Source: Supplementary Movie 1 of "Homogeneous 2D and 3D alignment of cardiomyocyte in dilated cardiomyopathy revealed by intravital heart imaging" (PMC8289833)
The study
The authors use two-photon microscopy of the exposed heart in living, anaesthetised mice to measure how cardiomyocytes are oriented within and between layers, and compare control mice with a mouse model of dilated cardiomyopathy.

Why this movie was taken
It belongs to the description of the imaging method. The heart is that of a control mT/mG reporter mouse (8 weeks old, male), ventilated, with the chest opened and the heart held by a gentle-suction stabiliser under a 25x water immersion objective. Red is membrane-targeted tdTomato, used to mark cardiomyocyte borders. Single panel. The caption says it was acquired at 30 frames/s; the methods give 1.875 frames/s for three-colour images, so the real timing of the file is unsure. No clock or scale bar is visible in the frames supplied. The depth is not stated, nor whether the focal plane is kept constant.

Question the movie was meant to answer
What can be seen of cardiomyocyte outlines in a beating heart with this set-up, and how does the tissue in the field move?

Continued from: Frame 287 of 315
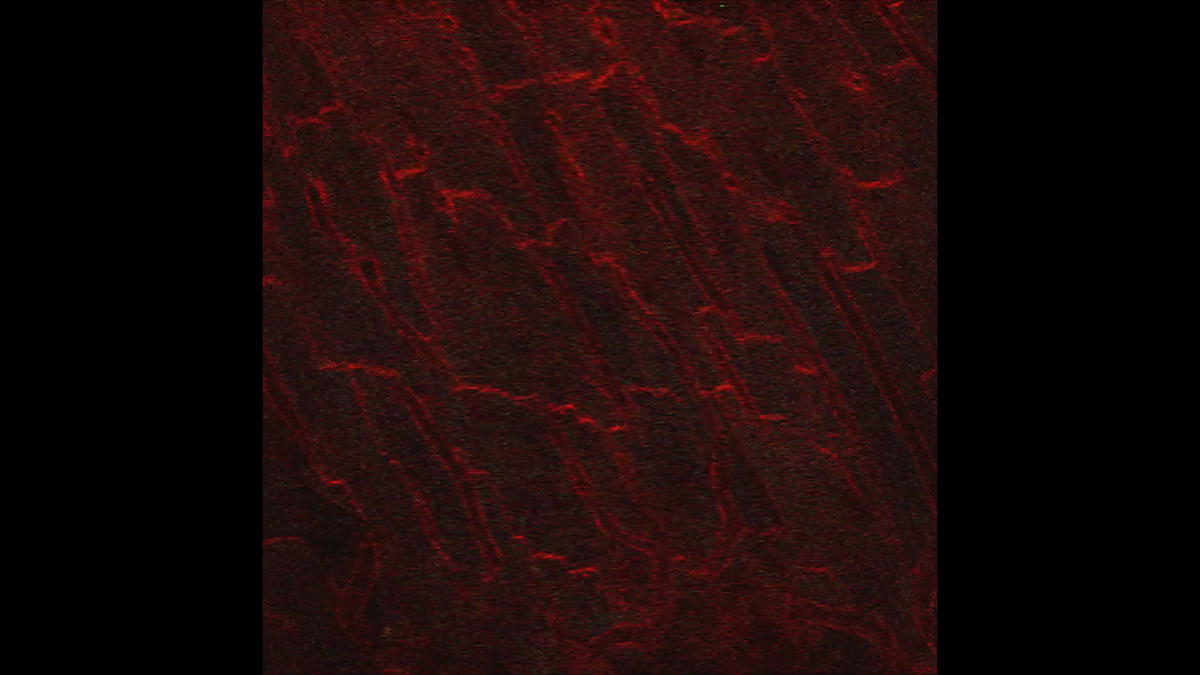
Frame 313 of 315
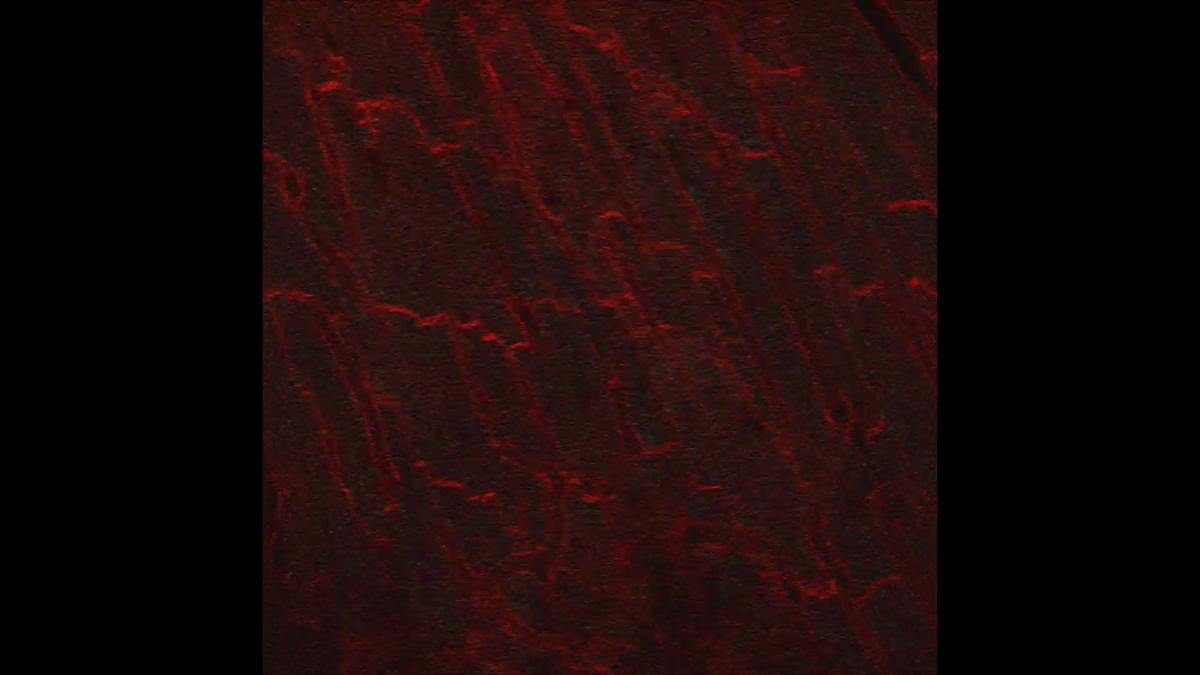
The ventricular wall completes another cycle and ends near its far turning point, with its myocytes still joined in the same order. From near rest, discs and the stepped chain shift up and left by over a tenth of the field. The myocytes stand a few degrees steeper, while spacing along them grows by only about one percent.

The departure is informative: upper discs stay almost still while lower ones already shift left and up, briefly shortening that spacing by more than seven percent; the upper discs then catch up. A wall starting to move during a top-to-bottom scan predicts this. Placing each row at the moment it was scanned removes most of the apparent stretch and shortening, so I now favour scan distortion over cyclic strain; any true strain left is only a few percent. Every image is held equally long, so the slower return of earlier cycles is not made by repeated frames.

The slide brings in a broad dark channel, perhaps a vessel or a cleft between myocytes, and a probable capillary profile. Both also appeared one cycle earlier, so neither is new. Borders remain traceable, but contraction of single myocytes does not show, and beat phase is not marked.

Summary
Ventricular myocytes are rod-shaped, share one prevailing direction and join end to end at intercalated discs, so excitation and force can pass along them. Membrane tdTomato outlines their borders and probably capillary endothelium too.

Over 315 frames the wall repeatedly slid up and left and returned, travelling nearly a fifth of the field each way. The file holds 105 separate images, each shown three times. A cycle takes 19.1 file frames, or 6.4 images, giving about 16.5 cycles without clear drift. The lag between upper and lower tissue shows that each scan lasted about 0.15 of a cycle, nearly the whole interval between images, so images appear consecutive and aliasing is unlikely. If 30 frames/s is the scanning rate, as the caption says, the cycle is 0.21 s, near 283 per minute. This fits a heartbeat, about 5 per second in a similar anaesthetised, ventilated mouse (PMC6079295). The methods' 1.875 frames/s is one sixteenth of 30, as averaging 16 scans would give. If playback at 30 frames/s is real time instead, the rate is 94 per minute and fits ventilation.

The myocytes kept their neighbours and discs throughout (frames 1, 77, 226, 313). Apparent disc spacing ranged from 3% shorter to 18% longer than in frame 1, always recovering. Allowing for when each row was scanned leaves only a few percent, so most of it is scan distortion rather than contraction. Small membrane rings came and went, probably with slight depth changes.

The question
The movie answers it largely. Outlines are clear: lateral borders, probable intercalated discs and capillary-like profiles stay traceable near rest (frames 1, 77, 226) and near the far turning point (frame 313). Some borders are faint or interrupted, and one plane cannot give whole-cell shape or orientation between layers. The motion is a repeated, reversible slide of the connected wall, oblique to the myocytes' long axis (frames 1–19 and the kymograph), with apparent shear from scanning (frame 10) and probable small depth changes. The wall swings out in about 0.3 of a cycle, lingers, and returns more slowly. Restraint is therefore incomplete, but readable outlines survive. Timing makes the heartbeat the likelier driver, but no ECG marks the phase, and shortening of the myocytes is not demonstrated.

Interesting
First, the discs midway down form a stepped chain across several neighbouring myocytes (frames 1, 77, 226, 313). Their cell ends may lie nearly in register, or fewer, broader cells may have stepped ends; single discs are known to be stepped (PMC6082312). This could affect how force and excitation spread. The chain is certain, its identity probable. A z-stack with N-cadherin and connexin 43 staining would test it.

Second, two dark ovals lie along one probable capillary. The lower one looks narrow in frame 7 and wider in frame 10, yet is wide again in frame 313 at nearly the phase of frame 7, so cyclic compression is not established. They could be lumen or unlabelled nuclei. I am moderately sure of a capillary. Intravascular dextran, a nuclear dye and fast z-stacks would distinguish these.

Third, a weak second rhythm rides on the main one: the far turning point varies sideways by one to two percent of the field, recurring about every 40 file frames, or 2.1 cycles. With 30 scans/s this is about 134 per minute, plausible for a ventilator, with the heart as the main driver. Beat-to-beat alternation is possible too. Simultaneous ECG and airway pressure, and a brief ventilator pause, would test this.

